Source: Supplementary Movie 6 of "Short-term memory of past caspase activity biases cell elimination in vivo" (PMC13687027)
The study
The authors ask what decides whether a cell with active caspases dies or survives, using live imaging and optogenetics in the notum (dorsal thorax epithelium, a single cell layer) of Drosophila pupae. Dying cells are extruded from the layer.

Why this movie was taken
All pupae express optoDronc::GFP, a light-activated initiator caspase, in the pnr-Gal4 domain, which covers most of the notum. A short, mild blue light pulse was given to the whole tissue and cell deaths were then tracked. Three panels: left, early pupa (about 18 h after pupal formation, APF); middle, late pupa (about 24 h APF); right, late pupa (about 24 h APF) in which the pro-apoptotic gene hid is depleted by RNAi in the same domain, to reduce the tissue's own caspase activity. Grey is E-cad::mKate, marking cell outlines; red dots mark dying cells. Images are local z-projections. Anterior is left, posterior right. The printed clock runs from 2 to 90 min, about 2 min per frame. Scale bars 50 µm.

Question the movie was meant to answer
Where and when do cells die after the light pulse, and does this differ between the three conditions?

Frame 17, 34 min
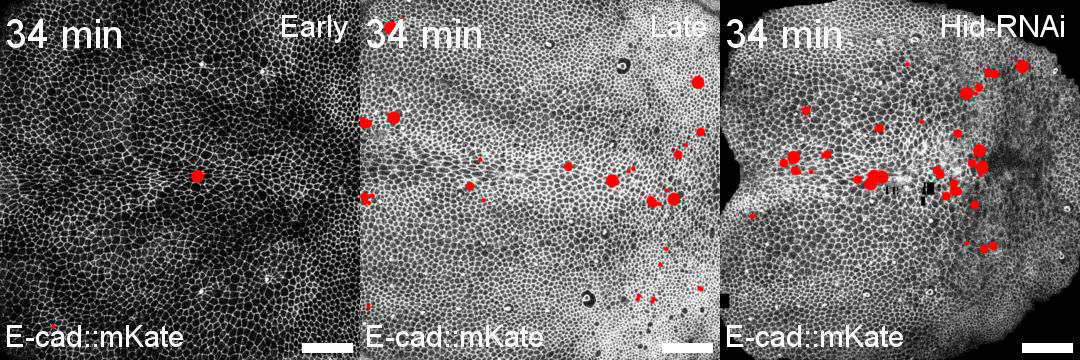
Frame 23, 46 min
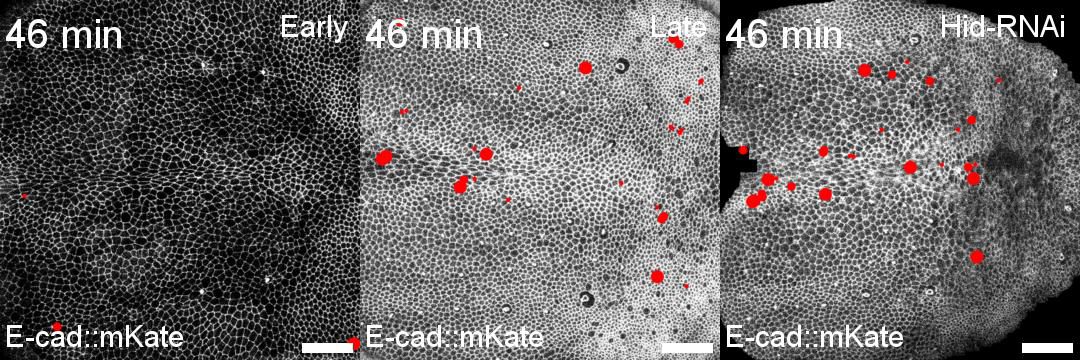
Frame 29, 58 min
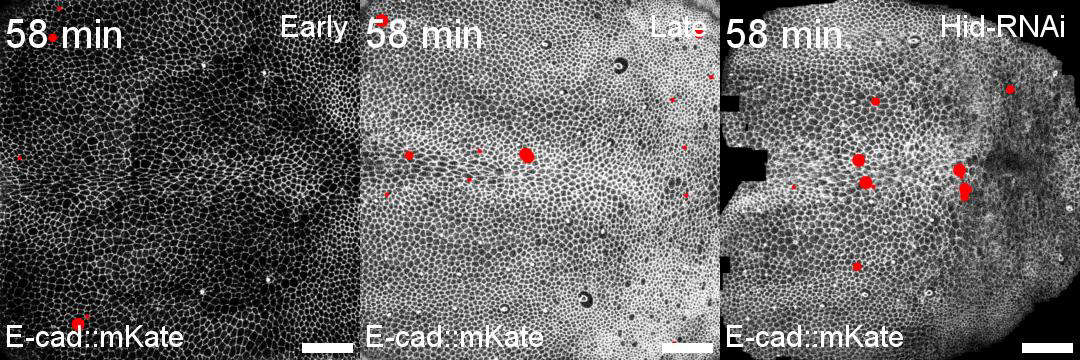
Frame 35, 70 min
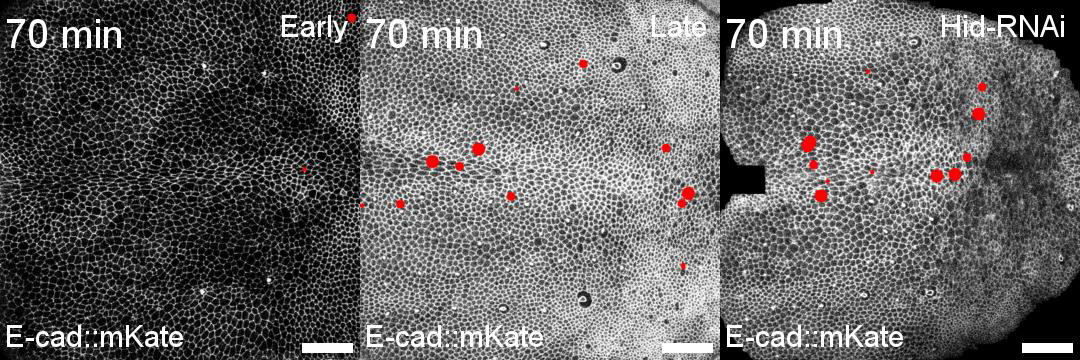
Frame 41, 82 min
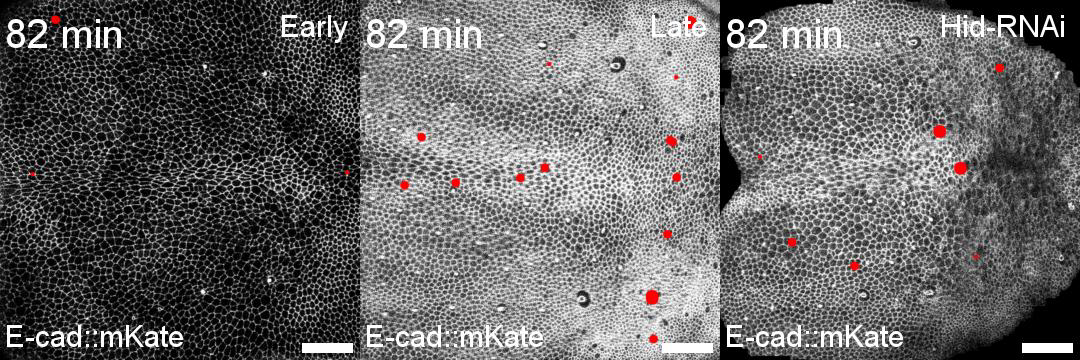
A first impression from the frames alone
Isolated lateral death sites are used twice, about 20 to 30 min apart. Seen: in lateral tissue where very few cells die, one site is marked around 42 min and again around 74 min. A second site about 70 µm away is marked around 46 to 48 min and again around 68 min. By eye each repeat falls within about one cell diameter of the first death, although the intervening marks had cleared. A further cell midway between the two sites peaks at about 78 min. The hid-depleted notum has a similar lateral repeat, around 46 and 66 min. Established: dying notum cells trigger ERK pulses that protect neighbours. Inference: a direct neighbour may be sensitised after an extrusion by stretch, loss of ERK protection or a shared high-caspase patch, or it may die when protection lapses. The notes tested only neighbours dying within minutes, not this longer lag.

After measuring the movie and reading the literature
Repeated lateral cell deaths look like local hotspots
In a fly thorax lit briefly to switch on a death enzyme, a few quiet spots are marked for a cell death twice about 20 to 30 minutes apart, most simply because some small patches are death-prone; a delayed effect of the first death on its neighbour was not consistently found.

The marks are where the first reader saw them: 3 of 3 named repeats are present. In the late notum one lateral site is marked at 42 and 74 min, a second site 68 µm away at 46 and 68 min, with a cell between them at 78 min. The hid-depleted notum has a pair at 46 and 66 min. After drift correction the two marks of each pair lie about half a cell apart. At this resolution I cannot tell a contact neighbour from one cell marked twice, and this must be said first.

Does one death make its neighbour die later? The evidence is inconsistent. I kept positions fixed, shuffled times, and counted pairs within 6 µm and 16 to 40 min. Before merging probable double marks there is no excess. After merging, the late notum has 12 against 11.9 expected, the hid-depleted notum 19 against 13.7 (p 0.043), and Movie 3 has 7 against 10.6. In lateral tissue the two late panels pool to 8 against 4.6 (p 0.02), but adding Movie 3 gives 10 against 9.2. These are one pupa each, the lateral cut was mine, and the test would miss a handful of true cases. I therefore call the sensitisation idea unsupported rather than excluded.

Place matters more clearly. Close pairs exceed a 12 µm jitter in 3 of 3 later pulsed panels, and not in the single unpulsed panel or in the early panel, which has only 18 deaths. With a gentler jitter the whole late panel is no longer significant, although lateral tissue in the late and hid panels still is. The simplest reading is small death-prone patches. Their cause is untested, because this movie has no caspase or ERK reporter.

I first took bright E-cadherin at the second site as a sign that the second cell was already constricting. That does not hold up: single deaths are bright beforehand as well, and pairs differ from singles in the late panel (7 of 10 against 15 of 47) but not in the hid panel (4 of 16 against 11 of 47).

Annotation remains a strong rival, since extrusion itself lasts 20 to 30 min, close to the lags seen.

The paper reports coarse clustering, ties it to past caspase activity, and cites one hour of neighbour protection. I found no lag analysis in what I read; its main figure images were not available. Clustered apoptosis after ERK loss is known in larval epidermis. What is left as new is a small, unreplicated hint of a preferred delay.

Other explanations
1. Same cell marked twice, or a first mark before true closure: about 25%. For: separations below one cell; hand-placed points; extrusion lasts 20-30 min, close to the lag; near-simultaneous marks 2-3 px apart exist elsewhere. Against: closure is what was scored; in sharper Movie 3 a repeat site shows several small cells. Cannot be settled without the raw stack.
2. Delayed death when ERK protection lapses: about 12%. For: 8 of 8 merged lateral pairs with lag of at least 8 min in late and hid fall at 16-40 min (expected 4.6, p 0.02). Against: only 2 of 6 in Movie 3 (expected 4.6); the lateral region and merging were chosen during analysis; the paper puts protection at 1 h, longer than the lags. No ERK reporter here, so untested.
3. Neighbour sensitised by the extrusion itself (stretch): about 8%. The same lag evidence for and against; no tension or caspase measurement.
4. Pure chance from density: about 5%. Lateral jitter nulls are against it in late and hid.
Sensory-organ cells mistaken for extrusions (a documented error) is untested and counted under 1.

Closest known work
PMC13687027 (opened by passages): nearest. Same movie; past caspase activity makes cells death-prone and deaths cluster. Left as new here: only pair-level, lag-resolved counts in three panels, with no consistent lag effect.
PMC11472926 (opened by passages): larval epidermal cells switch from isolated to clustered apoptosis when apoptosis-induced ERK is lost, tested against random simulation. Different tissue; concerns clustered deaths after ERK loss, not a preferred delay.
PMC10108703 (opened by passages): extrusion cascades in EGFR mutant embryos, not wild-type lagged pairs.
PMC10323232 (opened by passages): extrusion lasts 20-30 min; sensory-organ cells are mistaken for extrusions.
PMC8221813, Valon et al. 2021 (not available): ERK pulses protect neighbours; known here only through citing papers.

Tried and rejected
A strict red threshold missed most dots, relaxed in a check. Brightness of the second cell as proof that it constricted early: rejected, since single deaths are bright too. Power of the unmerged late-panel time-shuffle: 5 added echoes never detected, 10 in 45%, 15 in 78% of trials, so a handful of real cases would be missed. An unconstrained shuffle after merging is biased towards longer lags and was replaced by a constrained one. Post hoc 18-24 min bin: lateral late 2 vs 0.3, hid 4 vs 1.3, Movie 3 1 vs 2.4. Excess of pairs at 0-4 min in all three later pulsed panels may be double marks and is not claimed. Blurred frames 20, 27 and 41 were skipped in late-panel intensity tracks.

